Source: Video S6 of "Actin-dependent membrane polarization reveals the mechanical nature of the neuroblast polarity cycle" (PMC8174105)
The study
The authors film neuroblasts (asymmetrically dividing neural stem cells) in brains explanted from third-instar Drosophila larvae, and ask how the plasma membrane and the polarity protein aPKC behave through the division cycle.

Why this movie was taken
It images membrane and aPKC together, apparently without drug. GFP-aPKC is expressed from its own promoter. mCherry-PH, driven by worniu-GAL4 in the neuroblast lineage, binds the lipid PI(4,5)P2 and marks the plasma membrane of neuroblasts and their smaller progeny. Columns, left to right: GFP-aPKC (grey), mCherry-PH (grey), merge (aPKC green, membrane magenta). Top row: maximum projection of one hemisphere; bottom row: a single medial slice. Spinning-disk confocal, sections 0.5 µm apart, a stack every 20 s. The clock shows mm:ss relative to nuclear envelope breakdown (NEB), from -38:00 to 37:20. No scale bar is seen in the frames supplied.

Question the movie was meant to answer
Where and when does aPKC signal appear in the neuroblast relative to features of its membrane, and how does each change over time?

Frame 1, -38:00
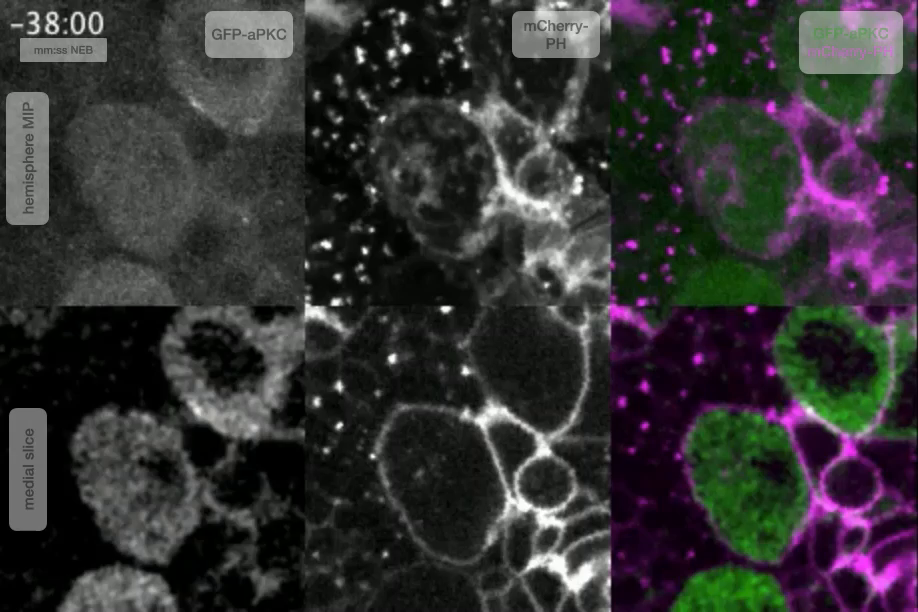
The central large cell is a neuroblast, a neural stem cell that divides asymmetrically to renew itself and bud off a small ganglion mother cell. Its progeny probably include the smaller, strongly PH-marked cells packed against one flank; parts of two more neuroblasts lie nearby. From other work, aPKC, the kinase of the Par complex, collects at the apical cortex in mitosis and phosphorylates fate determinants such as Miranda and Numb off that membrane, leaving them to the basal daughter. The membrane itself is a PI(4,5)P2-containing sheet that can fold and be dragged by the actomyosin cortex beneath it. The experiment asks whether aPKC's arrival and departure track such membrane features.

Thirty-eight minutes before NEB, the central neuroblast is in interphase and unpolarized: aPKC fills its cytoplasm, thinning over an off-centre patch that is probably part of the nucleus, with no cap along the PH-marked edge. The neighbouring neuroblast shows a clearer nuclear void, plus a small aPKC enrichment where it meets the progeny cluster. The central cell's membrane is a continuous outline in the medial slice, but in projection its surface carries uneven patches and strands of PH, suggesting that folds or PI(4,5)P2-rich domains exist before polarity. They show no matching aPKC pattern.

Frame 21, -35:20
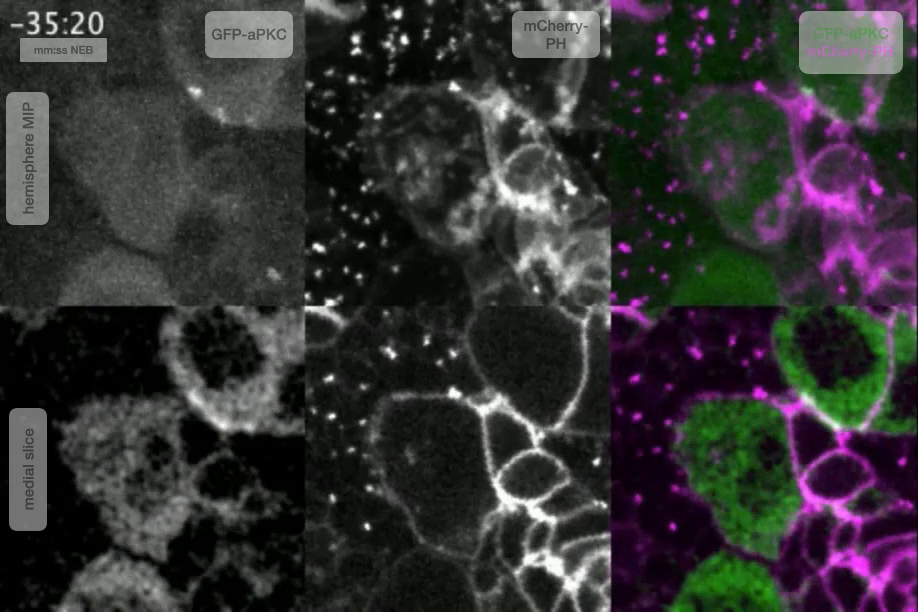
The central neuroblast is still unpolarized, but its surface is not static. aPKC remains cytoplasmic, with only small off-centre gaps where the nucleus probably lies and no cap at the cortex, so the Par complex has probably not yet been recruited there. Meanwhile the cell outline becomes more angular, and over roughly the last two minutes PH gathers into a small looped structure on the side facing the progeny. The loop appears in projection but not in the medial slice, so it lies above or below that plane. It could be a membrane fold or a protrusion from an adjoining small cell. aPKC does not follow it, so this membrane remodelling occurs without visible aPKC recruitment.

The neighbouring neuroblast keeps its nuclear void, while its aPKC patch beside the progeny strengthens and runs along the membrane. Cortical enrichment can therefore occur with an intact nucleus. A round progeny cell flattens into a lens, probably squeezed by its neighbours, although drift in the imaged plane could contribute.

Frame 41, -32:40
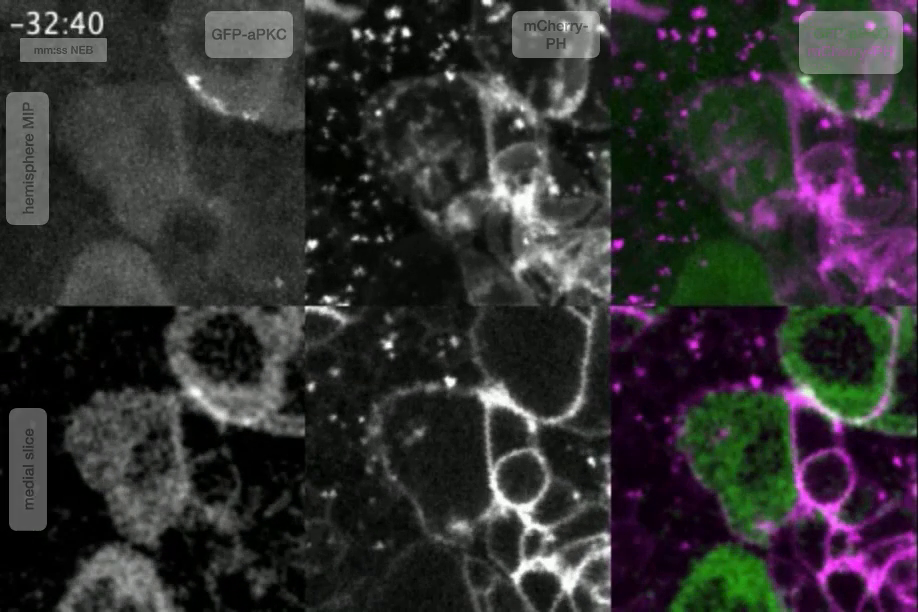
The central neuroblast keeps remodelling its membrane without building an aPKC cap. Its aPKC remains mostly cytoplasmic. At most there is a faint line along the progeny-facing edge, too weak to assign to one cell. The larger aPKC-poor region near that edge is probably nucleus shifting into the slice.

The PH loop closes into a compact patch within about two minutes, and a PH thickening then appears at the same corner in the medial slice. This suggests a fold or protrusion that collapsed or moved toward this plane, though the responsible cell remains unclear. A separate PH cluster grows inside the outline, possibly an internalized membrane or a deep infolding; aPKC does not collect on it.

The lens-shaped progeny cell is still flattened on one side at -34:00 and rounds up between then and -32:40, so its flattening was reversible. Rising cortical tension, perhaps before division, could do this, as could released squeezing. The neighbouring neuroblast's aPKC spreads farther along its progeny-facing membrane while its nuclear void persists.

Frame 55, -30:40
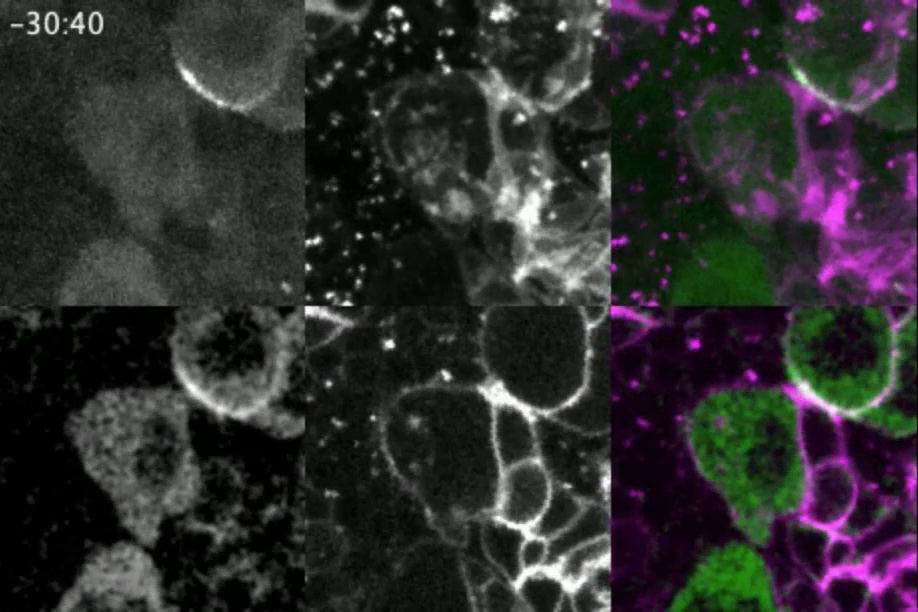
The neighbouring neuroblast consolidates its aPKC into a polarized domain while the central one remains unpolarized. Along the neighbour's membrane facing the central cell and its progeny, the patchy enrichment becomes a smoother, more continuous crescent, most clearly in projection. Its nuclear void persists, so it is probably in prophase, ahead of the central cell. In other neuroblast work, aPKC patches form at the apical cortex in prophase and then coalesce by actomyosin-driven flow; added recruitment could also fill the gaps here.

The central neuroblast's aPKC stays cytoplasmic around a now clearer nuclear void near the progeny-facing edge. The faint line there comes and goes, so it is not evidence of a growing cap. Its outline smooths and its progeny-facing side bows outward, while PH at the corner thins in the medial slice but persists in projection. That structure has therefore probably moved out of plane rather than disassembled. The internal PH cluster weakens in the slice, without aPKC recruitment.

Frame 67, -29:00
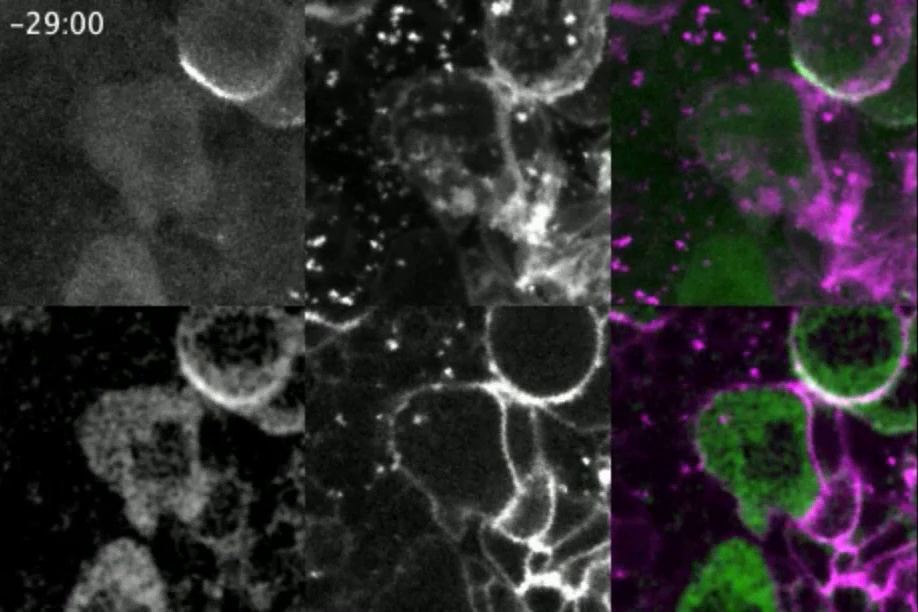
The central neuroblast pushes into its progeny while still unpolarized. Its progeny-facing side bows further out and a blunt lobe fills the corner beside its tapered tail. The adjoining progeny cell narrows, and the round one below is pressed into a wedge. That cell's rounding was therefore temporary too, which favours changing pressure from neighbours over preparation for division. The nuclear void becomes larger and clearer, probably as the nucleus moves into the slice; aPKC stays cytoplasmic, with no cap.

The neuroblast's membrane also makes short-lived structures. On the flank away from the progeny, a thin PH-marked spike appears by -30:00 and has largely shrunk to a spot by -29:00, like a brief filopodium or retraction fibre. The internal PH cluster tightens into a small ring, then a spot, consistent with an endocytic compartment. Neither gathers aPKC.

The neighbour keeps its crescent and nuclear void as its outline becomes more circular, consistent with early mitotic rounding driven by cortical tension.

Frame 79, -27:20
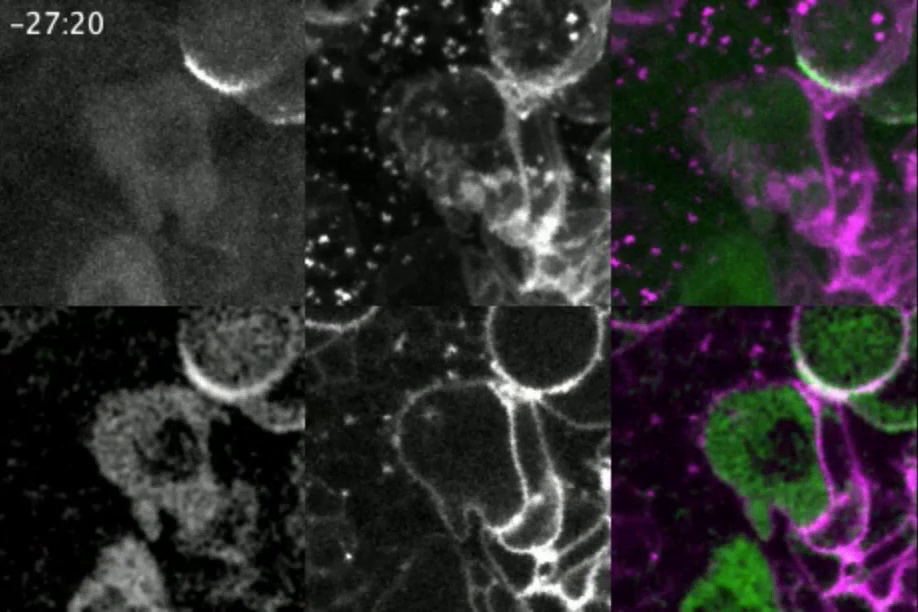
The neighbouring neuroblast enters mitosis proper: its nuclear envelope breaks down, or at least loses its barrier. Its aPKC-poor nuclear void is still distinct at -28:00, largely filled at -27:40 and gone by -27:20, as cytoplasmic aPKC mixes into the former nuclear space. This supports the earlier reading of prophase. Its crescent was already in place and remains on the same membrane, so in this cell cortical polarization preceded NEB by several minutes. PH outlines the whole cell, so the presence of membrane alone does not set the aPKC domain. Yet PH is about twice as bright under the crescent as on the free flank, so membrane may also be denser there, although apposed membranes of adjoining cells add to that signal.

The central neuroblast keeps an intact nucleus, with a rounder, sharper void, and no cap, as expected 27 minutes before its own NEB. Its blunt lobe and tapered tail are now separated by a deeper cleft, and the wedge-shaped progeny cell is pressed into a shallow cup beneath the lobe. In projection, PH strands fade from the half away from the tail while patches remain near the progeny; the internal PH spot also dims. Probably folds flatten and the endosome-like structure disperses or leaves the plane, again without aPKC recruitment.

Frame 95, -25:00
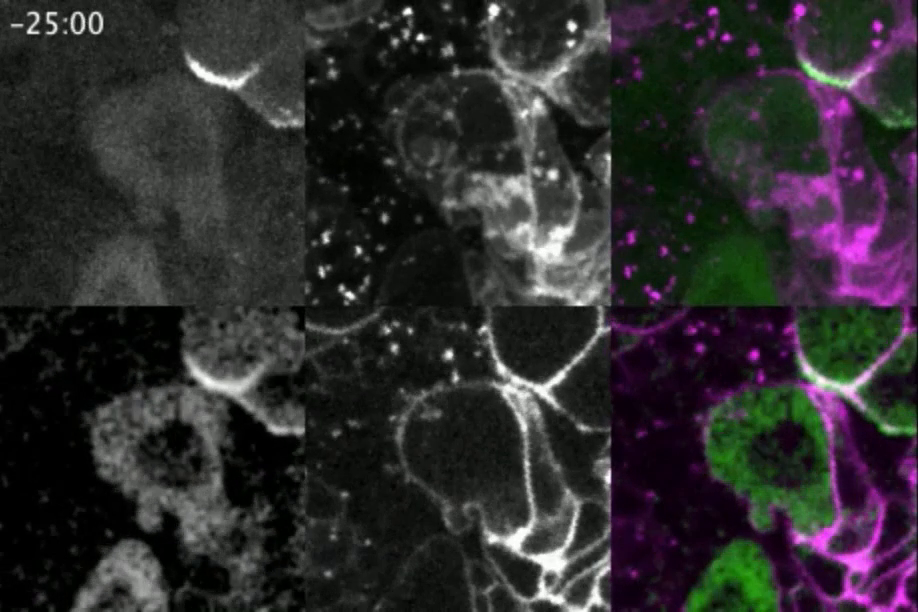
The central neuroblast reshapes its progeny-facing end while staying in interphase. Its tapered tail shortens into a rounded knob by -25:00, and the blunt lobe extends deeper, displacing the wedge-shaped progeny cell sideways. Local cortical contraction or packing pressure could do this. The rounder nuclear void still excludes aPKC, with no clear cap.

Its PH-marked surface stays active. Patches beside the progeny merge into a denser band in projection, probably folded or overlapping membrane from one or both cells, and a faint ring emerges on the opposite half. In the slice, the internal PH cluster strengthens again from about -26:20, so its earlier dimming was probably movement out of plane rather than dispersal. None recruits aPKC.

The neighbour keeps its aPKC crescent after NEB, now centred on a pointed lower end, as its outline flattens against an adjoining cell that also carries aPKC along its outer edge. The crescent probably tightens toward the pole, as cortical flow would produce, but this deformation makes flow hard to separate from shape change.

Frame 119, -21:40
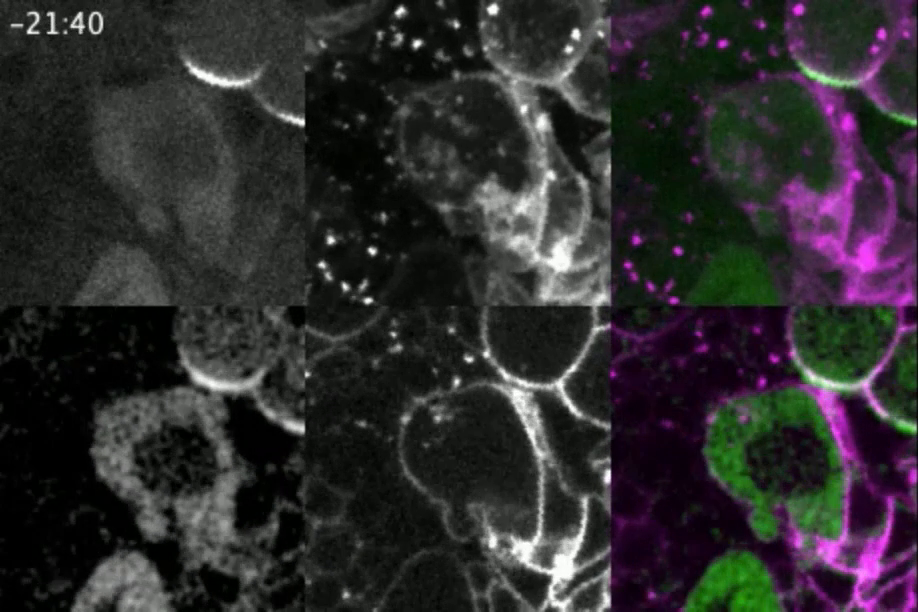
The central neuroblast is still in interphase, but its nucleus now occupies more of the slice. The aPKC-poor void widens and rounds between -25:00 and -21:40, through nuclear growth before mitosis or movement into this plane. aPKC remains cytoplasmic and fills the knob and lobe on either side of the persistent cleft, with no cortical cap.

Its flank bows outward, and the upper part of the elongated progeny cell beside it narrows into a thin, PH-bright band of closely apposed membranes, probably under packing pressure. In projection, the faint PH ring breaks up into scattered spots and short strands, so that membrane pattern is transient. The internal PH cluster persists without gathering aPKC.

The neighbouring neuroblast, about six minutes past NEB, loses its pointed end and rounds up, consistent with mitotic cortical tension. Its aPKC crescent relaxes into a smooth, broader arc, so the tightening suggested earlier was probably largely shape change. The adjoining cell also rounds, keeping aPKC on its outer edge.

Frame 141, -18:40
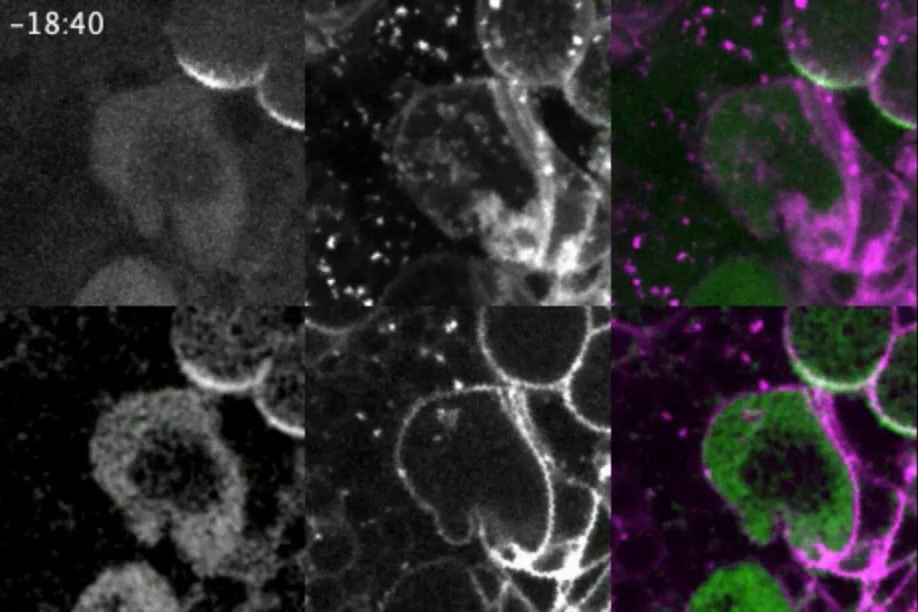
The central neuroblast is still unpolarized in interphase, while its shape becomes fuller and less drawn out. Its knob broadens into the cell body and the lobe's tapering aPKC-filled end becomes blunter, although the cleft between them persists. Gradual cortical tightening or changing pressure from the progeny could do this; the cell is not yet rounding as a whole. Its nucleus still excludes aPKC, and no cap forms even where PH-marked membrane is dense.

The compressed PH band along its flank resolves into two parallel membranes by -18:40, so the narrow space or progeny process between them probably reopens, unless it has shifted through the plane. Spots and short strands keep rearranging on the neuroblast surface, and the internal PH cluster takes on a small looped form, again without aPKC.

The neighbouring neuroblast, nearly nine minutes after NEB, keeps its aPKC on the same membrane. By -18:40 the crescent is somewhat wider, with a more uneven upper fringe in projection. This could be early spreading of the cap or a change in cell shape; there is no furrow yet to indicate division.

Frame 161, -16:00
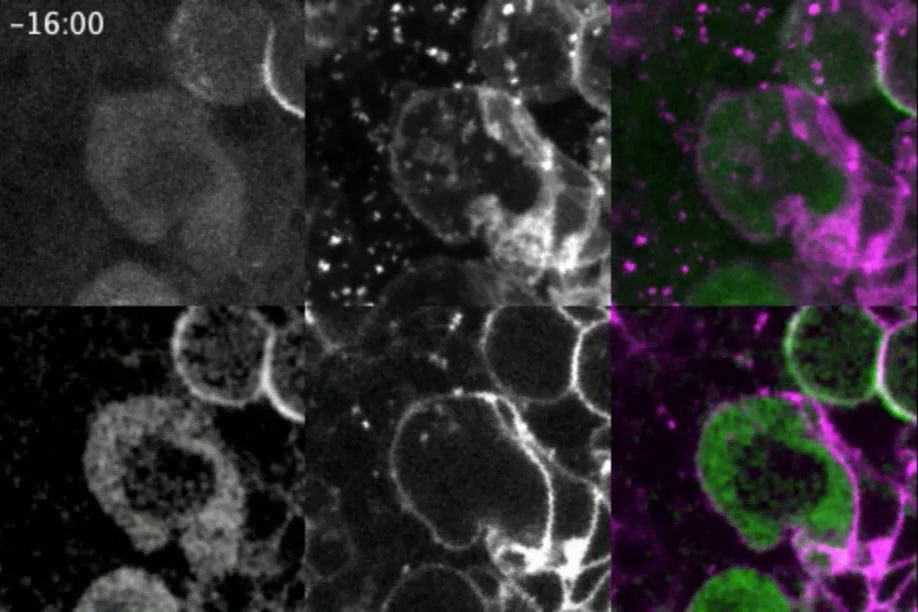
The neighbouring neuroblast dismantles its aPKC cap. About nine to eleven minutes after its NEB, its dense crescent thins and breaks into small patches in projection. Over the same minutes, aPKC extends up the sides in the medial slice, leaving a thinner rim over much of the visible cortex by -16:00. In other neuroblasts, caps spread basally in patches shortly after anaphase onset [PMC6524966], so this cell is probably in anaphase or telophase. It narrows and rounds, but no furrow is visible and its far end lies outside the field. Its membrane changes with the cap: PH along the former cap falls by about half between -19:00 and -17:00 while PH on the free flank hardly changes, so an apical membrane enrichment probably disperses with aPKC, though shifting contacts could contribute. The brightest aPKC now lies at its contact with the adjoining cell, where the two cortices cannot be cleanly separated.

The central neuroblast remains unpolarized around a well-defined nucleus. Its knob merges further into the cell body and the cleft becomes shallower. The paired flank membranes close up again, while PH gathers into a dense pocket near their upper end, probably folded or squeezed progeny membrane. The internal PH cluster shrinks to small spots; neither structure gathers aPKC.

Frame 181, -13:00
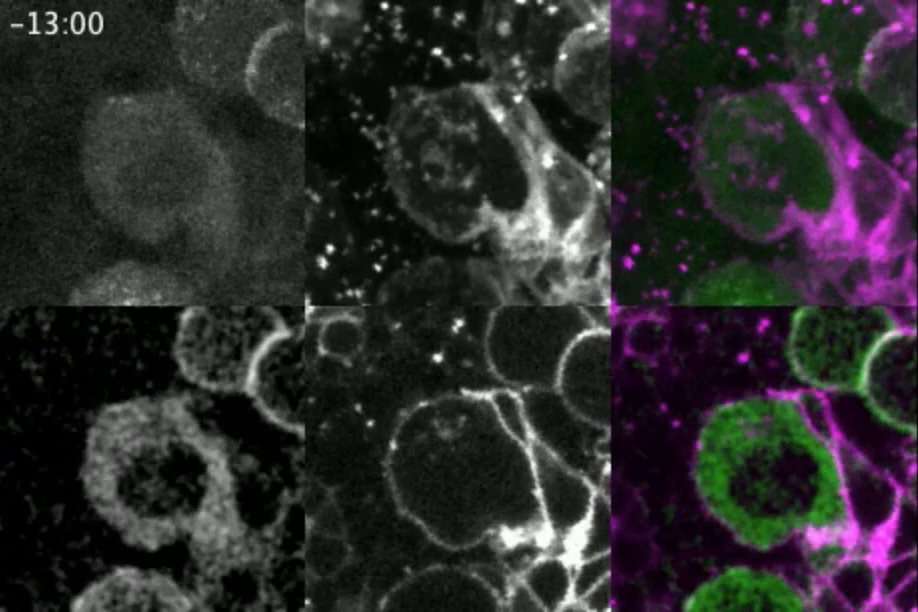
The central neuroblast becomes rounder while staying in interphase and unpolarized. In the medial slice its knob is absorbed into the body and the cleft beside the progeny nearly flattens, although a notch persists in projection. Rising cortical tension before mitosis could do this, as could relief of packing pressure. The nucleus is a compact, well-defined void, and aPKC remains in the surrounding cytoplasm without a clear cap. PH spots on the cell surface rearrange into more conspicuous short strands and a small ring, while the internal cluster reappears faintly. Neither recruits aPKC, so membrane patterning still shows no link to polarity. The paired flank membranes separate again into a narrow wedge, probably a squeezed progeny process reopening.

The neighbouring neuroblast's aPKC rim weakens further as its cap dissolves, still with no visible furrow. The adjoining cell bulges toward it, and the brightest aPKC follows that cell's curved edge beyond their contact. Much of the contact signal that was ambiguous at -16:00 therefore probably belongs to the adjoining cell.

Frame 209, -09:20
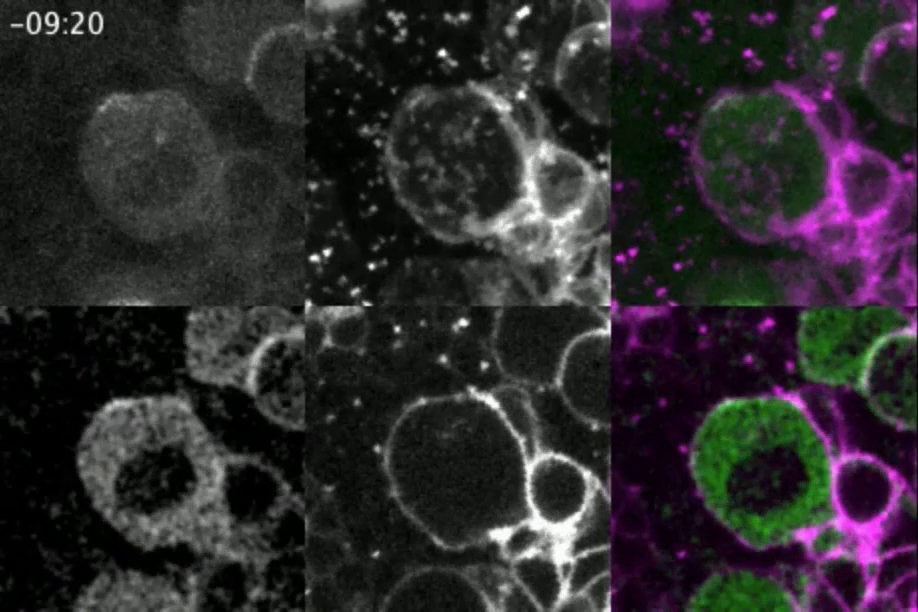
The central neuroblast begins to polarize about ten minutes before NEB. aPKC that had been only cytoplasmic becomes detectable along the cortex on the side away from most of the visible progeny: small, inconstant bright points give way by -10:00 to a thin, patchy arc, which persists at -09:20 in both slice and projection. This is probably the start of the apical cap, by recruitment from the cytoplasm in early prophase; in other neuroblasts this phase lasts about 11 minutes and ends just before NEB [PMC6524966]. The nucleus still excludes aPKC, so polarization again precedes NEB, as in the neighbouring neuroblast.

The neuroblast also rounds up as its progeny-side notch fills. Its PH strands and ring break into dispersed spots over the whole surface. Within the apical half, the brightest aPKC points tend to lie on or beside PH patches, including a small spot on the projected face, which is therefore more likely a surface membrane patch than a centrosome. PH spots on the basal half show much less aPKC, so PH alone does not recruit it.

The progeny cell beside it changes from an elongated wedge to a round profile, through released squeezing or its own tension. The neighbouring neuroblast's cortical aPKC fades further, while the adjoining cell keeps its bright rim.

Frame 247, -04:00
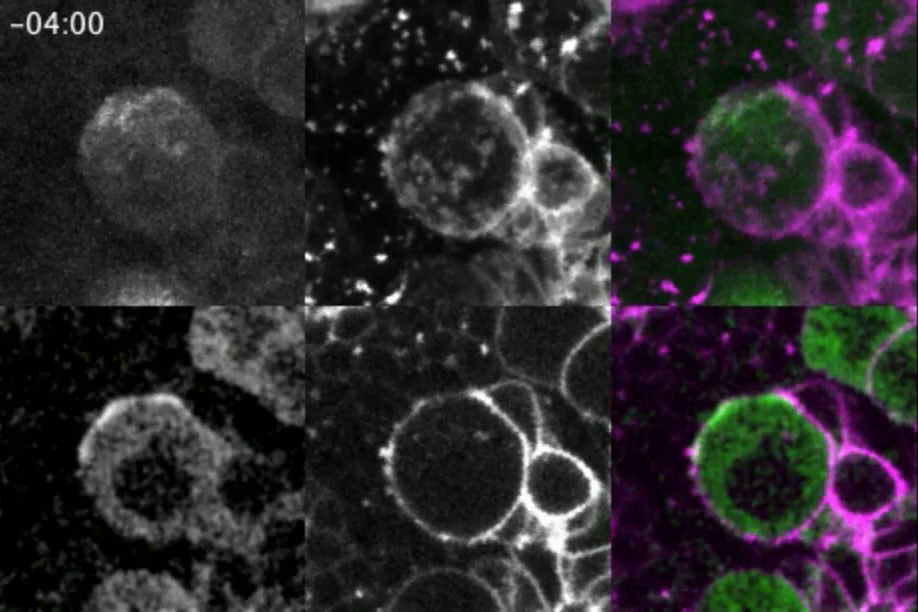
The central neuroblast builds its apical aPKC domain in prophase, with its nucleus still closed. In the medial slice, the thin arc strengthens unevenly and lengthens down the flank away from the progeny, becoming a broader, nearly continuous crescent by -04:00. In projection the change is slow until about -05:40, then aPKC patches and short strands spread over the apical hemisphere. This suggests accelerating recruitment from the cytoplasm, without visible coalescence into a tight cap yet. The nucleus still excludes aPKC, but its boundary looks less sharp at the end.

The cell becomes nearly circular, consistent with mitotic cortical tension, and small PH-marked bumps form on the crescent's flank. The membrane has not gathered apically: averaged over the projection, PH is if anything brighter on the basal half, so aPKC becomes asymmetric first. At fine scale, though, the two are linked. Apical aPKC patches lie preferentially on PH-rich patches and strands, and the persistent aPKC spot on the cell's face travels with a PH patch, so it is probably membrane rather than a centrosome. Many basal PH patches carry little aPKC.

The adjoining cell loses its bright aPKC rim while keeping its PH outline, as expected if its own cap is dissolving.

